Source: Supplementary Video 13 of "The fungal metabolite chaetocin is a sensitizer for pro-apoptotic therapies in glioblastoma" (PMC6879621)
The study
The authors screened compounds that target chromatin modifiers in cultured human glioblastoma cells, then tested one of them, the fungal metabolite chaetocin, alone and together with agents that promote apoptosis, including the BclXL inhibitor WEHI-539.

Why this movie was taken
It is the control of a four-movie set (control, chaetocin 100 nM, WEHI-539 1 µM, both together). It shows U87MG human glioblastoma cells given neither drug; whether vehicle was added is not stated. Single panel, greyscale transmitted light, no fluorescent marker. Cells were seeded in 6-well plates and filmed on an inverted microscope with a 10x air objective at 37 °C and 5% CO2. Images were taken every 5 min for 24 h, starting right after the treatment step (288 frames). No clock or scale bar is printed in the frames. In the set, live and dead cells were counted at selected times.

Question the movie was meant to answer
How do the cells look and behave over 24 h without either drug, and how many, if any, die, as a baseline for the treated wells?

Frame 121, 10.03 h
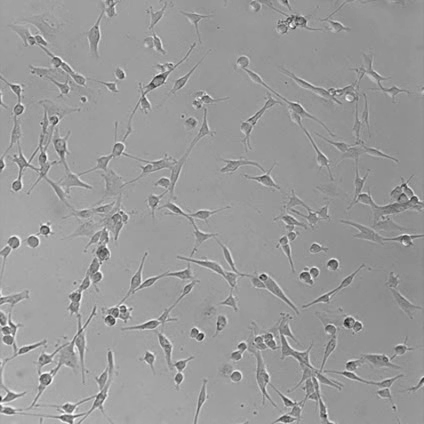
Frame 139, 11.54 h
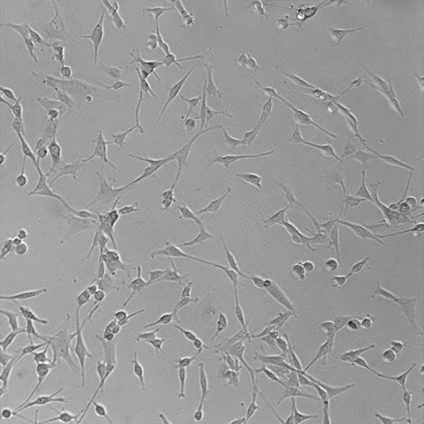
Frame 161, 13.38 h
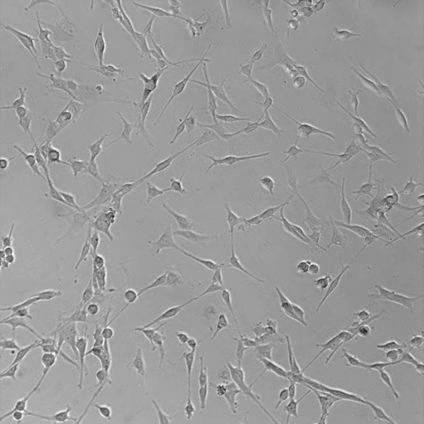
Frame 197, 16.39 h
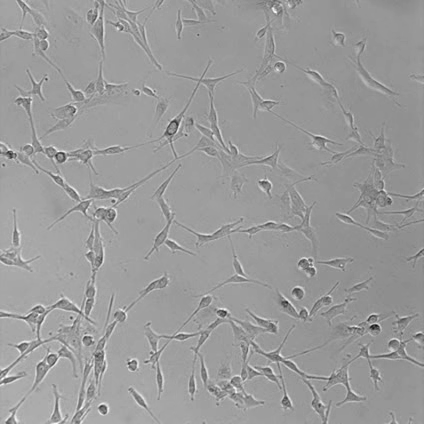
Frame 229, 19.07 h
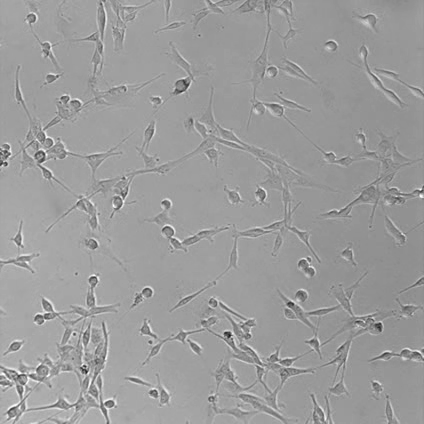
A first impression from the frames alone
A cell stays unusually dark for about 11 hours, while elongated and moving, before it detaches and becomes a death candidate. Frames show: a dark spindle is already distinct at about 9.5 h, when a round cell is perched on it. It remains darker than its neighbours through 11.5-19 h, changes shape and shifts toward the centre, shows pale oval areas in the body at about 15-19 h, then draws in and is a detached bumpy sphere by 20.99 h. It can probably be traced back to the star-shaped cell in the same area from about 3-7 h, but that link is less secure. Inference: this could be a visible pre-lethal state such as vacuolation, lipid or lysosome accumulation, stress, or an engulfed neighbour. If so, label-free contrast might predict death hours ahead. Overlap with another cell could also darken it.

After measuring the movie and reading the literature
One long-dark cell rounds up, probably dies
One undrugged tumour cell was already dark in the first frame, stayed dark and mobile for about 21 hours, then rounded up, detached and probably died; with one such cell, and somewhat less extreme dark cells surviving in other wells, the films cannot say whether darkness warns of death.

What is missing comes first. To say that darkness warns of death, one must compare death rates of dark and pale attached cells, blind, across many wells. That was not possible here: automatic tracks mixed attached cells with round and stacked ones. The record is one cell.

That cell is real and was dark for longer than first described. Backward tracking leads from the sphere in the last frame to a dark spindle in frame 1. It is star-shaped from about 2 to 9 h, a spindle or triangle until about 19 h, then rounds up and loses its tether between frames 249 and 252, about 20.8 h. It stays as a shrinking, rough, dark sphere for the remaining 3 h without dividing. Death is likely but is judged from shape alone. A cell that sat on it at 9-11 h left without changing its darkness, and there are no frame faults.

It is an outlier in its field: 2.4 of about 100 spots are darker, and it exceeds the field's 95th percentile in 90% of sampled frames. The darkness has no visible onset and is flat from 4 to 19 h. It exceeds its earlier range from about 17.5 h, some 3.4 h before detachment, while the body compacts and before rounding is complete. Compaction alone could do this, but an early dying state could too. The pale ovals look like nuclei, probably two, so vacuoles are not needed.

In three other movies, four of four hand-picked dark cells with secure tracks are still present at the end: one drug-free, two under WEHI-539 and one under chaetocin. Their darkest pixels match this cell in normalised contrast. By rank in their own fields they are less extreme, above the 95th percentile in 0-17% of frames. They therefore weaken a strong forecast but do not refute it. One insecure track in the drug-free control ends at a black body. In the main movie another cell turned black by frame 81 after looking ordinary, also on an insecure track.

I favour a long-standing dense appearance with no shown link to the death; a binucleate or senescent background is plausible, given 12% X-gal-positive control cells.

The paper shows this sphere unlabelled in Fig. 3K and plots cell number in 3L; the passages read do not mention dark cells. Label-free recognition of dying cells and multinucleated U-87 cells are known.

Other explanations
1. Long pre-lethal state (lysosomes, lipid, vacuoles, stress): about 20%. For: exceptional rank darkness, probable death, late darkening. Against: no onset seen, flat for 15 h, dark survivors elsewhere, ovals look like nuclei. Not excluded, since the state may predate frame 1.
2. Binucleate, polyploid or senescent cell as the reason for both look and fate: about 30%, overlapping with the best reading and with rival 1. For: two ovals; 12% X-gal-positive cells in the paper's control. Against: no DNA or X-gal stain on this cell; not flat or giant.
3. Stalled or lethal mitotic rounding at the end: about 10%. For: attached cell rounds. Against: no division in 3 h, rough shrinking body, pale centre still outlined after rounding.
4. Overlap or an engulfed neighbour: under 5%. Perched cell leaves, darkness stays. Two apposed cells early on are unlikely, given one outline with shared processes.
5. Focus or brightness artefact: under 5%. Neighbours stay pale and values are background-normalised.

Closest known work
Nearest opened: PMC11205186 (D-MAINS, passages), which classifies mitosis, interphase, apoptosis, necrosis and senescence from label-free images. Same: state read from contrast and shape. Differs: current state with marker validation, not one dark glioma cell's fate hours later.
PMC10563152 (passages): label-free apoptotic bodies, onset to within one 5-min frame. Differs: onset, not hours before.
PMC9865596 (passages): multinucleated giant and slow-cycling U-87 cells after X-rays. Differs: irradiated, stained, no dark-cell tracking.
PMC5923373 (abstract only): tumour cell lines contain polyploid, often multinucleated giant cells.
Left as new: only a single-cell record of about 21 h of darkness before probable death. No paper in the searches (titles and abstracts only) reports darkness of attached glioma cells as a forecast.

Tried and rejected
My first version said equally dark cells survive. The rank test showed the survivors are less extreme in their own fields, so that claim is withdrawn. Rising darkness over many hours: flat contrast. Overlap: rejected. Automatic list of persistent dark tracks: mostly round or stacked cells, no usable death rate. All very dark events in the main movie: 5 clusters. Only this one follows a long dark attached phase; one, near (338,103), becomes black by frame 81 after looking ordinary, on an insecure track in a crowd; the other three start at frame 1, lie in a pile or touch the edge and are uninformative. Duplicate seeds in a check (rows 1, 3, 4; rows 5, 6) counted once; row 0 drifts, not used. WEHI-539 row 1 of a check jumps to debris, not used. A check failed and was redone in a check. TRAIL-set control dropped for contrast scale.

